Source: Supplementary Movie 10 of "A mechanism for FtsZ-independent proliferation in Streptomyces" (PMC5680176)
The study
The authors compare wild-type Streptomyces venezuelae, a bacterium that grows from the cell tip as branching hyphae, with a mutant lacking the cell division gene ftsZ. They use time-lapse microscopy in microfluidic devices to study how the mycelium is organised and how it responds to damage.

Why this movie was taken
It is one of several wild-type examples (example 3) filmed with a membrane dye. Wild-type spores were loaded into a home-made, agarose-based microfluidic device with narrow channels (about 1 µm wide, not visible in fluorescence); hyphae can also escape into the space between agar and glass. The medium is GYM with 0.5 µg/ml FM4-64, which stains membranes. There is a single greyscale panel, the FM4-64 channel; brighter means more dye signal. Images were taken every 15 min (73 frames). No clock or scale bar is printed.

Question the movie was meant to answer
What membrane structures, if any, can be seen inside wild-type hyphae over time, and what is the state of the hyphae where they are seen?

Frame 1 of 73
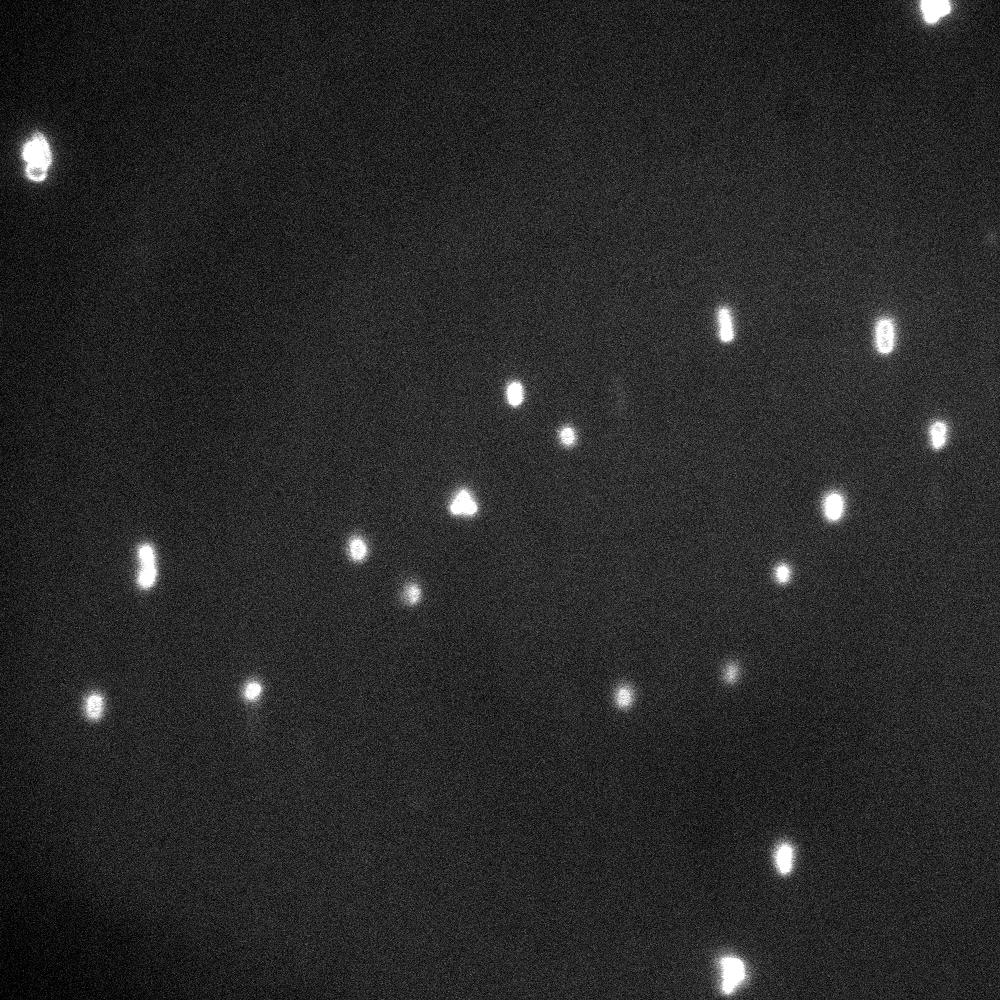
These are wild-type *Streptomyces venezuelae* spores at or near the start of germination, before any mycelium exists. Each body is a compact, heavily labelled round or oval cell. Some sit singly and others as short rods or small clusters, probably spores still joined from the chain they formed in or lodged together during loading. No definite germ tube is visible. A few cells show a brighter rim around a dimmer interior, as expected for dye in the cell envelope, but most are too bright to resolve internal membranes, and FM4-64 may also bind the spore wall.

Normally, a spore rehydrates, swells and sends out germ tubes. DivIVA-based complexes direct wall synthesis to the tips, so hyphae lengthen there and branch from the sides. FtsZ builds occasional cross-walls that divide the hypha into long compartments with many chromosomes, without separating them into free cells. A compartment can therefore be lost while its neighbours survive, provided something seals the boundary.

FM4-64 fluoresces strongly once inserted in lipid, so it should outline hyphae and reveal cross-walls or other internal membrane. Over about 18 hours, the movie asks where such structures appear, and whether those hyphae are growing, stalled or damaged.

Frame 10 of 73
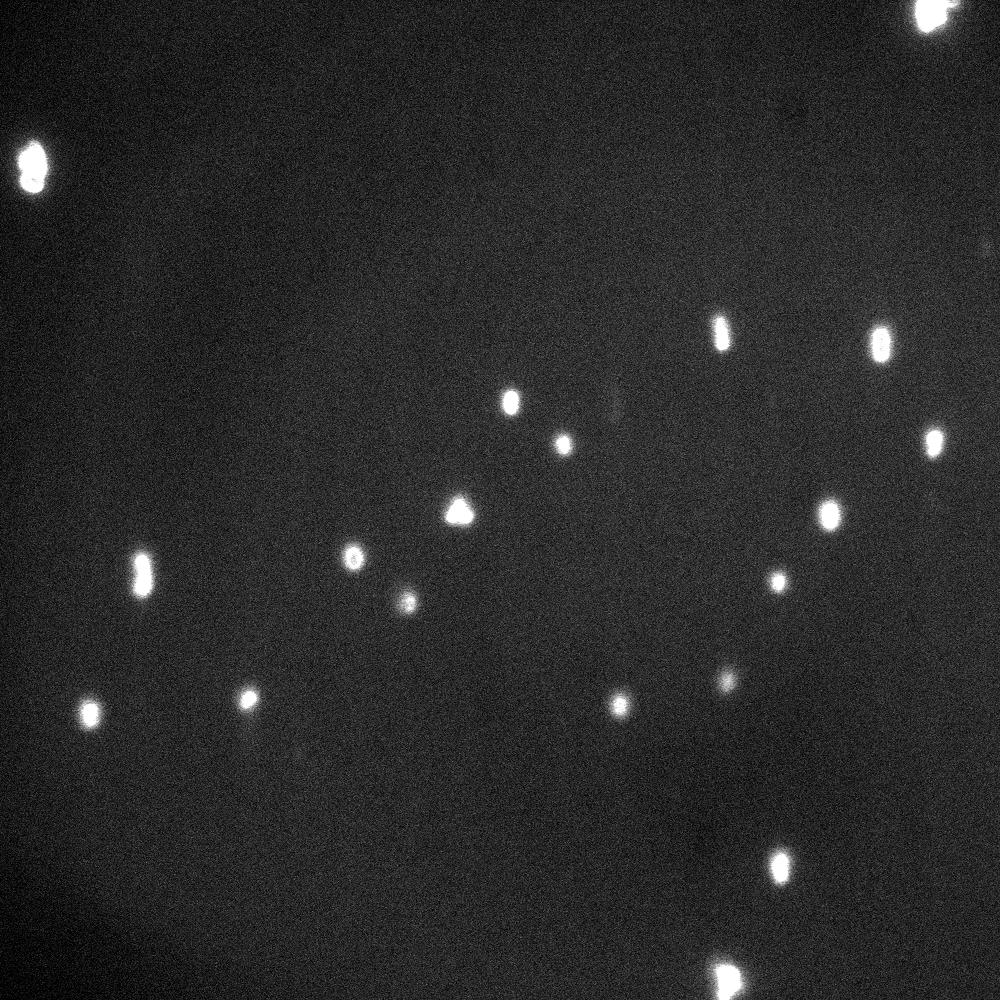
Germination is just starting after about 2.25 hours, but in only one place. At the cluster on the upper right edge, a small bump appears on its flank and by now is a short stub with a bright outline, probably the first germ tube. Everywhere else the spores keep their compact outlines and their places relative to their neighbours, so any growth is too small to resolve. In other work on *Streptomyces*, spores first rehydrate and restart metabolism, then swell, and only afterwards send out a tube (PMC5693915). The remaining spores are probably in those preparatory phases, but dormant or dead spores would look the same here.

The FM4-64 signal has become stronger and more filled-in in several spores, including the small cell attached to the cluster near the left edge, which first showed a clear rim. More dye may be reaching the envelope as the coat becomes permeable, though a slight focus change could do the same. One spore now shows a clearer rim around a dim centre, which fits envelope labelling and gives no evidence of internal membranes.

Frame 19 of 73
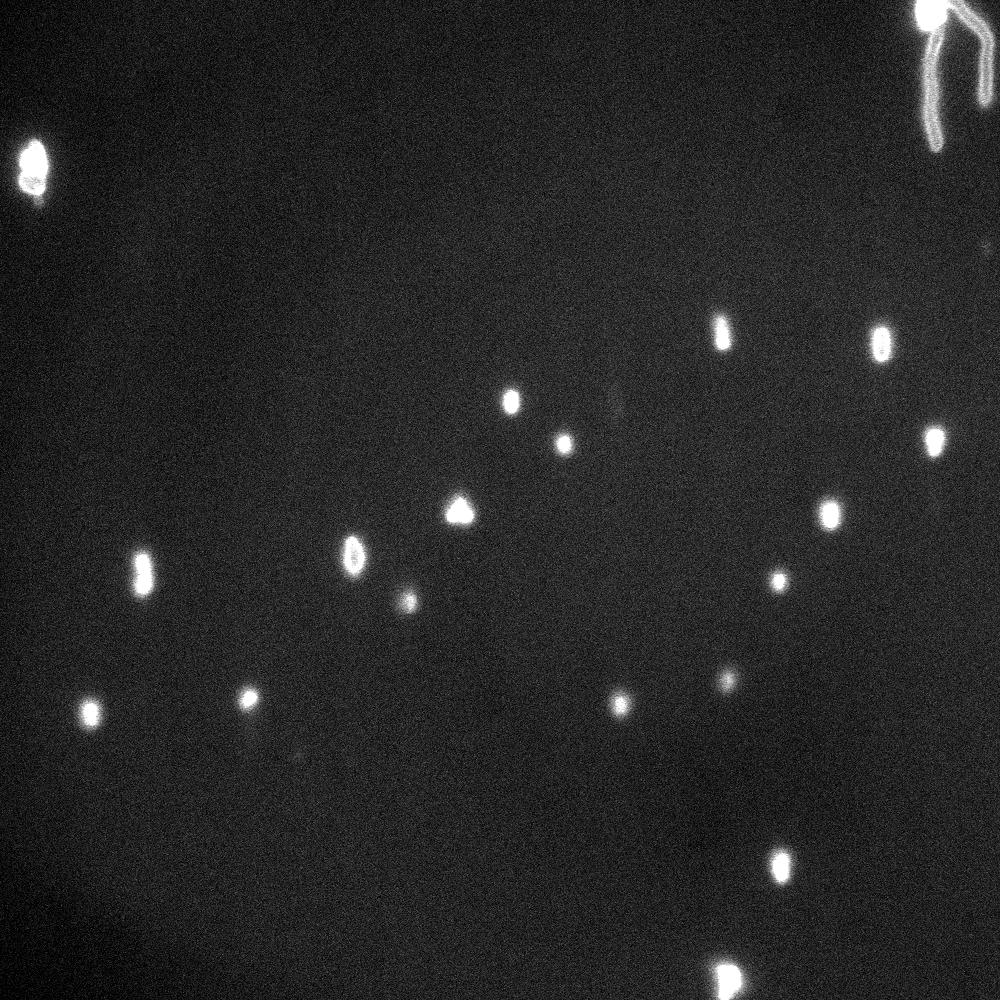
Germination is now under way, but only in a minority of spores. The cluster at the upper right edge has sent out two germ tubes. The first grew from the stub already present at 2.25 h, and the second emerged about half an hour later and is now the longer. The second grows almost straight down and lengthens steadily, as expected if wall synthesis is confined to its tip. The first bends and then runs parallel to it, probably steered by a channel wall. FM4-64 outlines both sides of each tube around a dimmer lumen, with no clear cross-wall or internal membrane, so these are young, actively growing hyphae with a simple envelope.

The isolated spore with the clear rim has stretched from round to elongated, mostly late in this interval. A faint nub also protrudes from the cluster near the left edge, perhaps an emerging germ tube. Most other spores are unchanged and may be slow, dormant or dead.

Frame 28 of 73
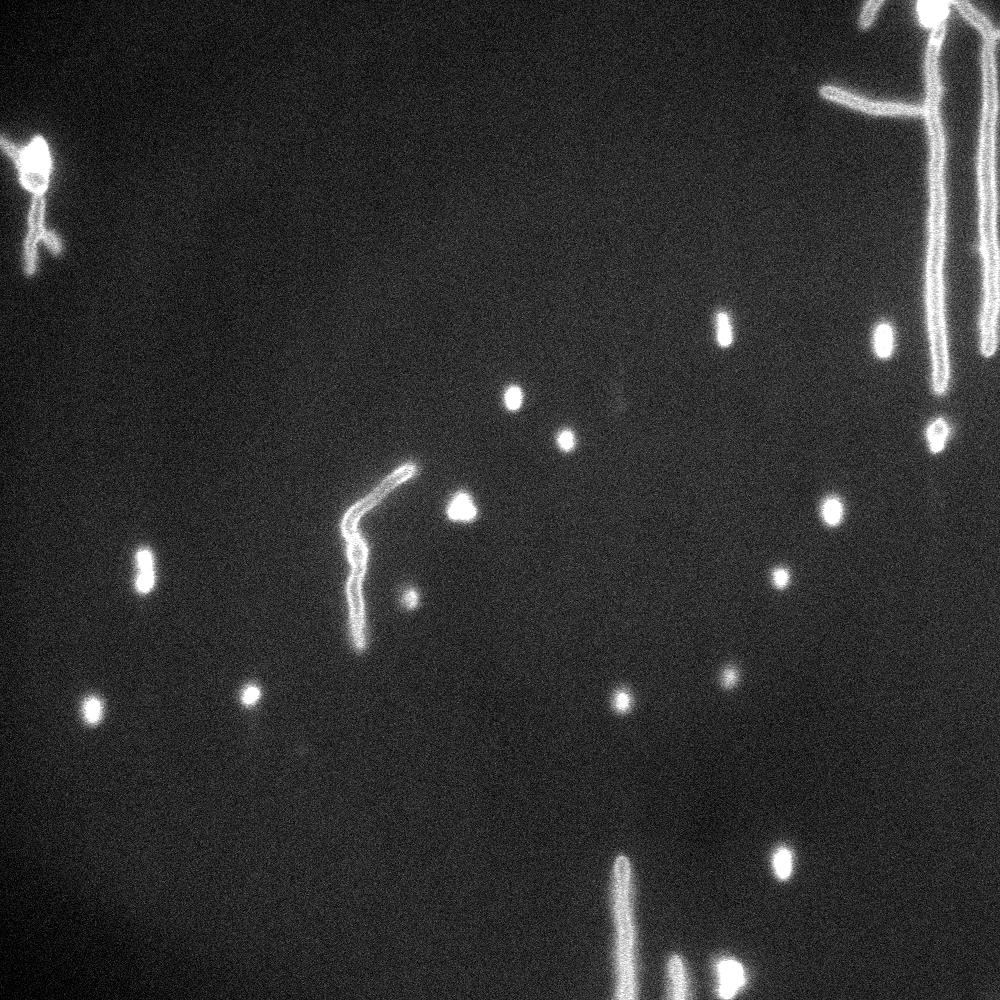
Tip growth is turning the germlings into a young mycelium, and the oldest hypha is already being partitioned. The long downward hypha at the upper right cluster keeps extending, and faster late in the interval than early. This is probably because a longer hypha has more cytoplasm to supply the tip with wall precursors. A lateral branch has emerged from its older wall, far behind the tip, so a second growth site has been set up there. In *Streptomyces*, DivIVA foci seed such sites. Close to the parent spore, a bright transverse FM4-64 band appears across this hypha at about 6 h and stays put, probably the first FtsZ-dependent cross-wall. It lies in the oldest, non-growing wall of a hypha whose tip is still accelerating.

The elongated isolated spore has sent out germ tubes from both ends, leaving the original spore body as a slight bulge between them. The nub on the cluster near the left edge was indeed a germ tube; it has branched close to its tip, and a second tube has emerged. Other hyphae have grown into view from below.

Elsewhere FM4-64 still outlines a dim, undivided lumen. These hyphae are intact and growing, while most remaining spores are unchanged.

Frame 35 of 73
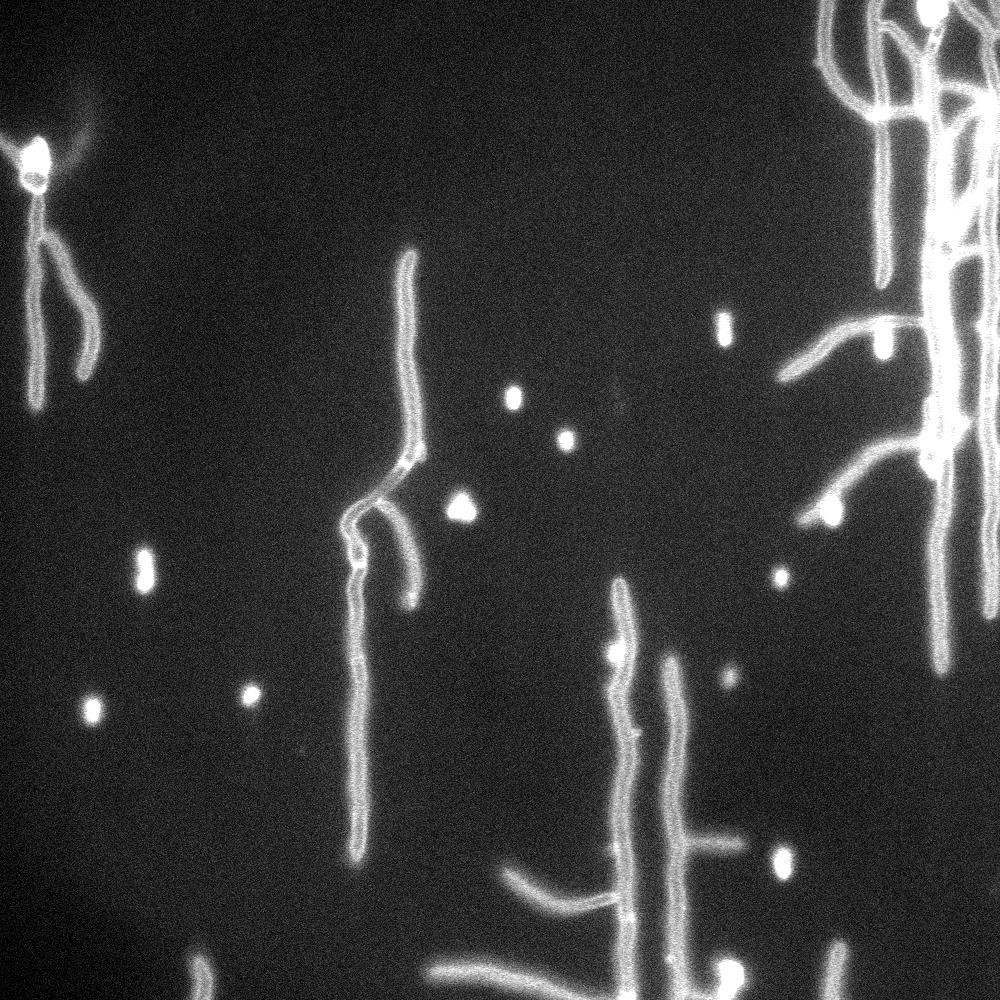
The hyphae have moved from simple elongation to repeated branching, so the mycelium now adds growing tips as well as length. Several laterals leave the older walls at the upper right, and overlapping hyphae there are too bright to resolve internally. The central germling's lower tube accelerates, its upper tube has turned and now runs straight, probably in a channel, and a side branch has formed between them. Leading tips nudged two ungerminated spores along before growing past them, showing that turgor-driven extension is forceful enough to move an obstacle and continue.

Partitioning, first seen in the oldest upper right hypha, now reaches the central germling. Bright transverse FM4-64 bands form where its lower tube joins the spore body, and later near the upper tube's bend, while the earlier band beneath the upper right spore persists. These are probably FtsZ-dependent cross-walls in older segments, although small foci beside the bend and along the lower hyphae could be emerging branches. The hyphae carrying them look intact, with advancing tips.

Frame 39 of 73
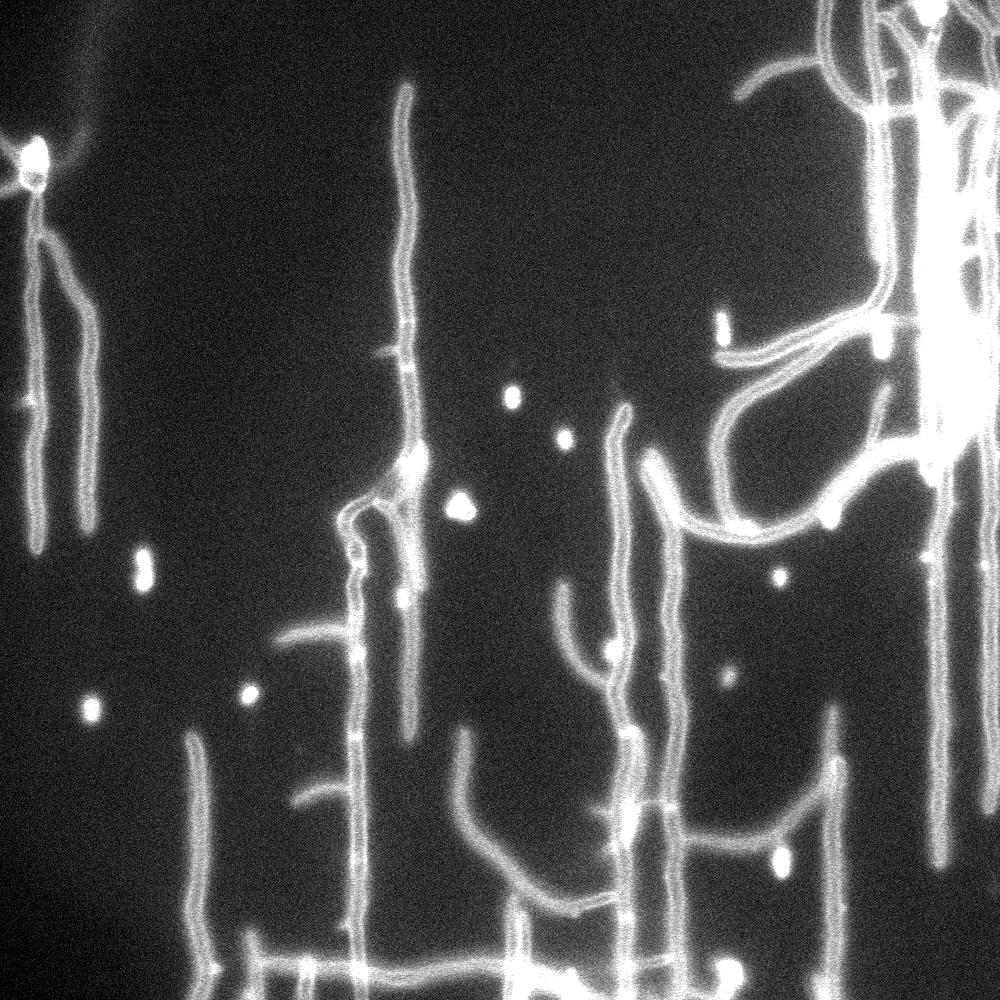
The mycelium is now growing exponentially in tips as well as length, and its older segments are being partitioned. The main tips advance steadily, by about two hypha-widths every 15 minutes, while new laterals emerge well behind them. The foci left uncertain at frame 35, beside the central germling's bend and on a lower hypha, are now branches running back alongside their parents.

FM4-64 marks clearer transverse bands along the central hypha, spaced several widths apart. One on its lower arm brightened first, then stayed put as a lateral emerged just beside it; two on the upper arm flank a new nub. These are probably FtsZ-dependent cross-walls, though a branch base seen end-on could look similar. They sit in intact, evenly wide hyphae whose tips keep extending, so they fit normal growth, not damage.

Where hyphae from separate clusters meet, they turn and run together; the brightness there is probably overlap, with no evidence of fusion.

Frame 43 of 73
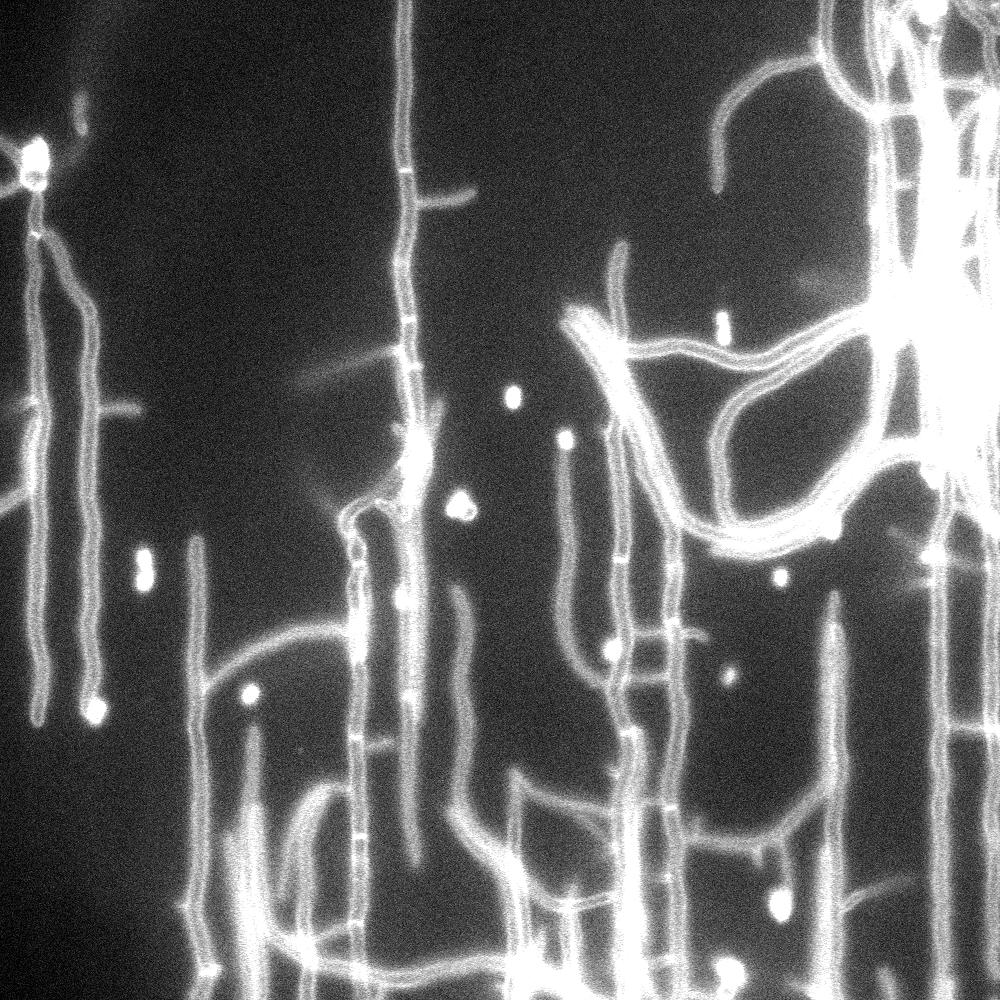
Cross-wall formation is now following tip growth outward, so the hyphae are being divided into compartments without losing integrity. A sharp transverse FM4-64 band appears across the central germling's lower arm, and another far up its upper arm, each resolving within about 15–30 minutes and then staying put. Bands present at frame 39 have not moved although the tips have advanced, and several have no branch beside them. This strengthens the cross-wall reading, as FtsZ-guided septa should be fixed in the non-growing wall.

Order varies: on the lower arm a lateral emerges beside an existing band, whereas on the upper arm the new band follows the lateral. A cross-wall is therefore not a strict prerequisite for a nearby branch.

The two hyphae on the left keep about their earlier pace, but the side branch running down from the central bend slows to about one hypha-width per 15 minutes, an early sign that extension is faltering. A side branch elsewhere pushes an ungerminated spore ahead of it. The rounded outline below the central bend is the original spore body, still closed off by the band at its lower end. Elsewhere the lumen shows only these thin bands, with no extensive membrane assembly and no sign of damage.

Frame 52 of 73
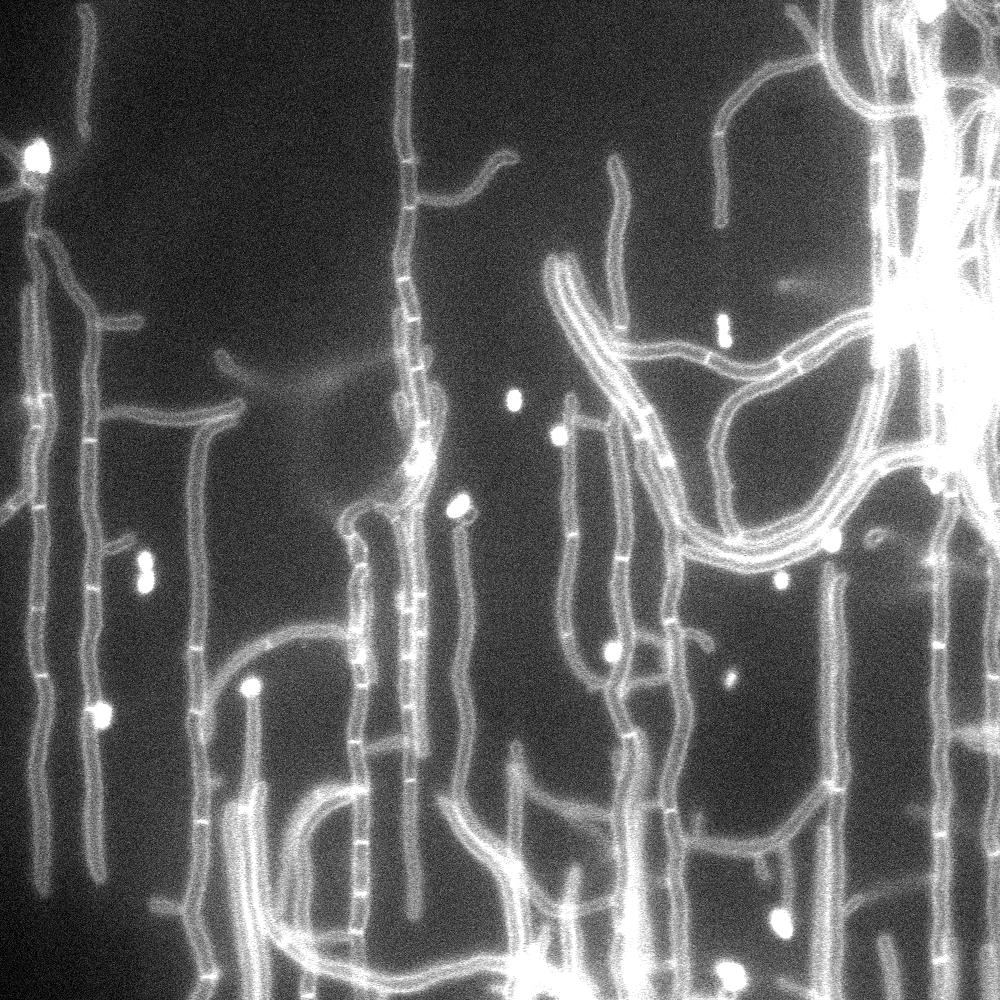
The mycelium is shifting from mainly lengthening to dividing up the length it has already made. The two hyphae on the left had almost no cross-walls along their long lower arms; each has now formed several sharp transverse FM4-64 bands, and more subdivide the central hypha. These bands persist once formed and some lack nearby branches, supporting FtsZ-dependent septation behind the tip. They are not all fixed in place, however: on the central upper arm the outermost band moves outward by about one hypha-width while inner bands barely move, so the compartments between them are lengthening slightly.

Meanwhile, tip extension slows: the leftmost tip advanced roughly one and a half hypha-widths per 15 minutes early on, but less than half by the end. Nutrient depletion, light or dye stress, or confinement could explain this; the movie cannot distinguish them. One hypha has stalled against a spore, whereas another turned on meeting a lateral and grew alongside it.

The side walls dim, probably through bleaching, which makes the bands stand out. In the curved bundle, one compact patch is thicker and brighter than the septa nearby; it could be closely spaced septa or a small membrane accumulation. Hyphae remain evenly wide and intact, and I see no extensive internal membrane assembly.

